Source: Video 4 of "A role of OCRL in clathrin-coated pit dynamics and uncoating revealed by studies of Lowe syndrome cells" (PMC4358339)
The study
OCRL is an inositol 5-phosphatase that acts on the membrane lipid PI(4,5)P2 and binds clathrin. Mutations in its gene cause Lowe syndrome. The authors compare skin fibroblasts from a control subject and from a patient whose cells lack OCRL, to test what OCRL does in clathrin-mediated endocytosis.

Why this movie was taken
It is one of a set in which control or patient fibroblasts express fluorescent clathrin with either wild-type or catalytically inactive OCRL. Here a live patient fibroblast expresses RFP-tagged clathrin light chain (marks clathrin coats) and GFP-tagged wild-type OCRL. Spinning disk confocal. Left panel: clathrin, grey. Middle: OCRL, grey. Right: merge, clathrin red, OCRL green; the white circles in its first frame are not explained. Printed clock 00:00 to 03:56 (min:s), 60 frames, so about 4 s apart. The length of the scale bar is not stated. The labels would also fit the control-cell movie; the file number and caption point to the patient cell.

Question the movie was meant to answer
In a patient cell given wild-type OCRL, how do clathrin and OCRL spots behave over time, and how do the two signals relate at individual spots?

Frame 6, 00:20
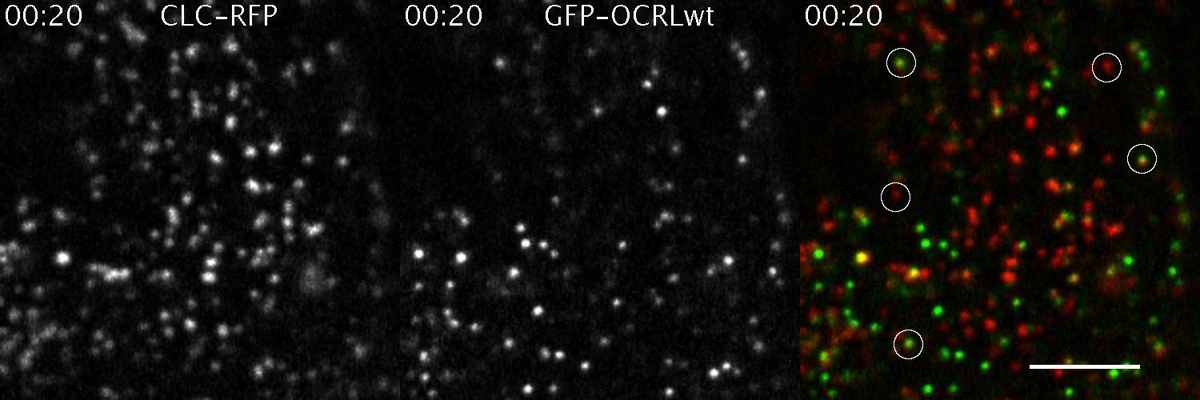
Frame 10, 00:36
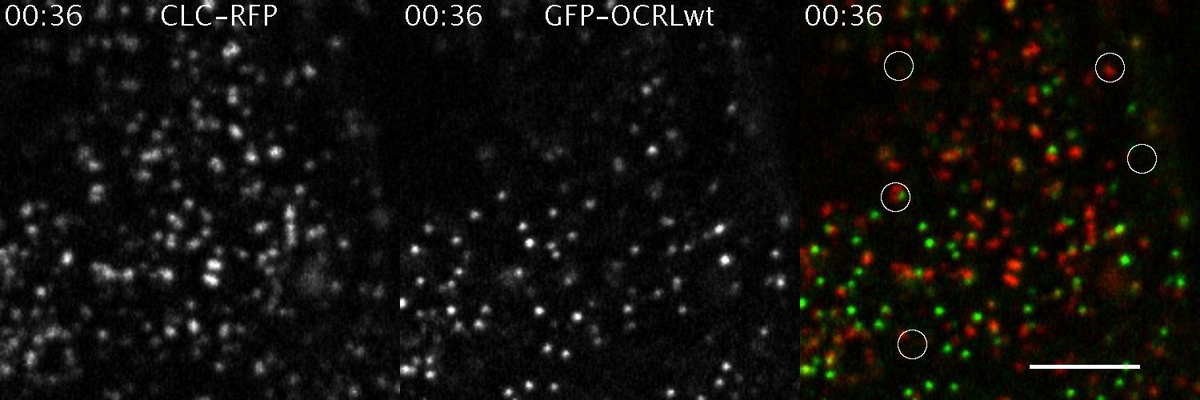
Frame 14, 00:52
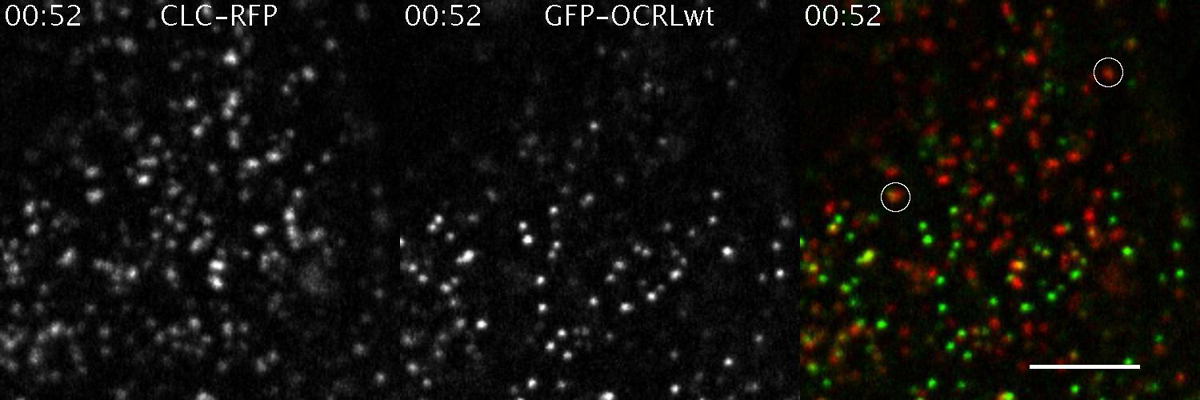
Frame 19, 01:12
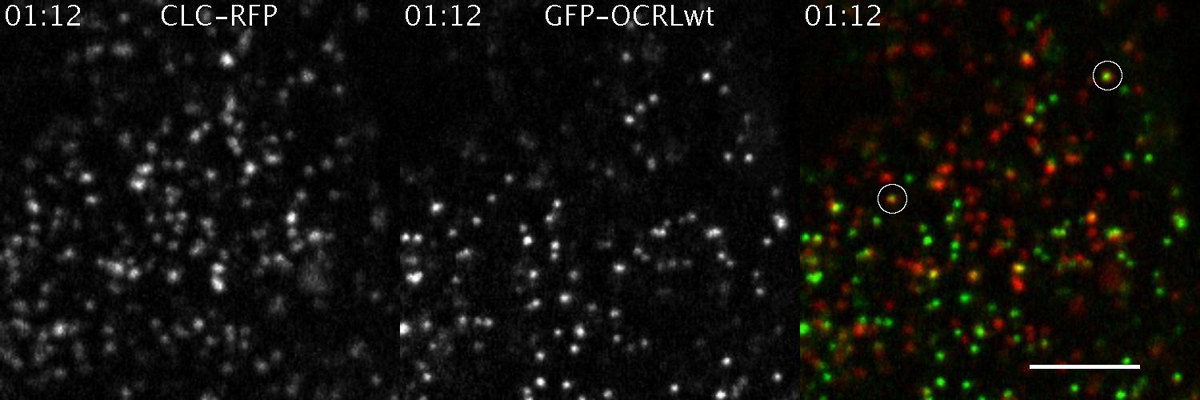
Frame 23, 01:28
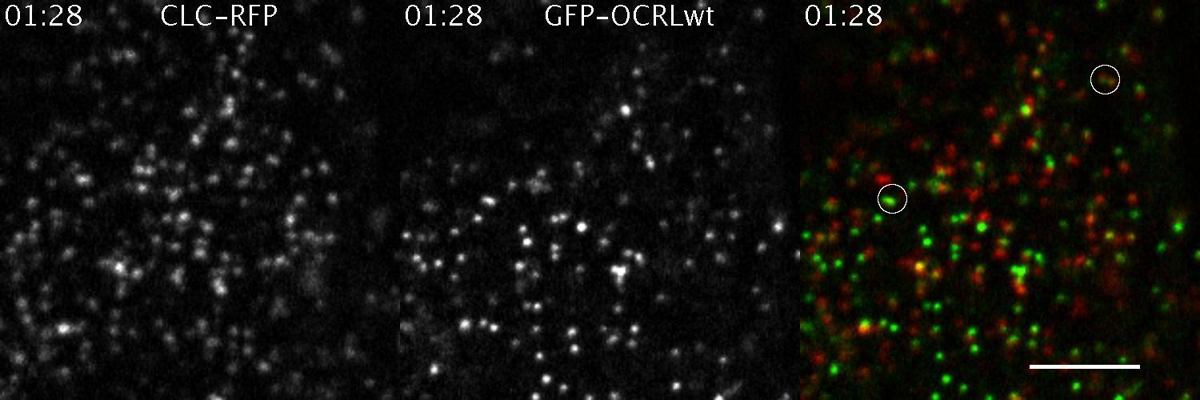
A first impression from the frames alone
A long-lived OCRL pair behaves like a tethered doublet: it slowly rotates at nearly constant spacing. Seen: the two OCRL spots stay close together for most of the movie. Their joining line turns from steep (about 00:20 to 01:28) through oblique (02:12 to 02:36) to nearly level (03:16 to 03:56). The gap changes only modestly. Two independently diffusing vesicles should drift apart over minutes. Inference: they may be two domains of one larger endosome, two endosomes held by a tether or contact site, or two endosomes on one cytoskeletal element. The notes recorded persistence but not the rotation. Known: OCRL occurs on early endosomes carrying Rab5 and APPL1.

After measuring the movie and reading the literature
Two neighbouring vesicles turn without clear tether
In one pair of OCRL-carrying spots, probably vesicles, the two stay about 0.6 micrometres apart for four minutes while the line between them turns by about 45 degrees, but mostly in two jumps and with a gap that varies twofold, so no link between them is shown.

No marker or drug test of a link is possible in this movie, and only one pair in one cell is at issue. What follows rests on motion alone.

OCRL is recruited to clathrin-coated pits as the coat is lost and is also found on endosomes (source text). The first reader proposed that two bright OCRL spots in a rescued patient cell are tethered, because they remain close while their joining line turns.

The spots are real and long-lived. A montage, automatic tracking and a two-Gaussian fit agree that both can be followed to the last frame. They lie about 0.6 µm apart by my calibration from Figure 4F, and the line turns by about 46 degrees.

The description is too smooth. The angle sits on three plateaus, near 66, 35 and 22 degrees, and most turning happens in two single-frame steps, at frames 31-32 and 49-50. The spacing ranges from 9 to 20 pixels. At the first step the upper spot also brightens and becomes steadier, so docking, a focus change or a swap with another vesicle are all possible at 4 s per frame.

Is a link needed? Over 30 frames the spots move relative to each other as much as two independent spots would. Their displacements are correlated, at 0.37, but 9 of 12 other close pairs reach that, with median 0.60. Sharing of motion is local and fades with distance. With it included, independent spots give so steady a spacing in 14% of runs and so large a rotation in 14.5%. Nearby spots do not rotate with the pair. A simulated rigid doublet would have had half the observed scatter, so the test could have seen one.

Some results count against this ordinary reading. Steadiness and rotation together occur in only about 1% of runs, before allowing for the choice of the pair by eye, and in 0 of 12 other close pairs. From frame 32 the spacing is as steady as a rigid pair's. But that segment was chosen afterwards, its probability under shared motion is 6-11%, and another close pair is almost as steady, and moves together more closely, without turning. Videos 2 and 3 show no steady, turning pair, though Video 2 offered only two close pairs.

The paper neither mentions nor plots this pair. Confined early endosomes making small displacements, and endosome contacts, are already described. I read the doublet as two slow vesicles in a shared neighbourhood, at about 70%. That they are endosomes, and what moves or holds them, is untested. Interest is low.

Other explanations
1. Tether, contact site or common anchor, formed only around frame 32: about 15%. For: SD 1.04 px there, simulated rigid doublet with 1 px jitter 0.96; radial displacement correlation 0.82; displacement correlation 0.71, reached by 3 of 12 other close pairs; 0 of 692 far 25-frame windows had SD <=1.04. Against: segment chosen after the fact; P 0.06-0.11 with local shared motion; it turns only 14 degrees there, less than typical for the null; another close pair (frames 29-60) has SD 1.6 px and correlation 0.91 with 4 degrees of turning.
2. One larger endosome with two domains: about 3%. Against: gap falls to 9.3 px; midpoint signal 22.7 vs 19.3 at the same distance on outer sides; frames 6-31 not rigid (SD 1.95 vs 0.97; tangential/radial 0.79). A dim neck is not excluded.
3. Identity swap of A at 31-32: about 15%, overlapping with the best explanation, not added to it. For: jump, brightening and steadier motion together. Against: no gap or second spot seen; 4-5 px jumps occur elsewhere in A's track. It would remove a third of the rotation.
4. Whole-field rotation or drift: about 2%. Against: nearby spots rotate as a group only +2.8, -5.5, -5.3 and -1.5 degrees in four windows (its printed 'pair rot' is wrong, it is the change in spacing; angles are); drift is 1-3 px.
About 10% is left for causes not listed, such as movement in depth in this single plane.

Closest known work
PMC10939199 (2024, passages opened), nearest: early endosomes alternate confined motion with small displacements, attributed to movement of the traps. Same: slow spots, small jumps. Differs: single endosomes; the passages read report no pair geometry or OCRL.
PMC10397212 (2023, passages opened): APPL1 and EEA1 endosomes collide, kiss-and-run and fuse, EEA1 as tether. Same: possible biology of a doublet. Differs: no resolved pair turning at a fixed gap in the passages read.
PMC11304332 (2024, passages opened): single endosomes rotate in discontinuous steps. Differs: rotation of one endosome.
PMC4358339 (source, opened): no pair analysis.
Left as new: only the description of one OCRL pair.

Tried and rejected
Rigid doublet for the whole movie: expected SD about 1 px, seen 2.0. Whole-field rotation or drift. Bridging signal: not meaningful. Videos 2 and 3: Video 3 has a steady pair (SD 1.79 px) that turned 7 degrees in 30 frames, and one that turned 71 degrees with SD 6.2; Video 2 had two close pairs, SD 3.2 and 5.2. Video 1: too few lasting spots. Far pairs as the only baseline: makes A-B look exceptional but ignores shared local motion; replaced by close pairs, first with A and B included, then excluded, with the same result.

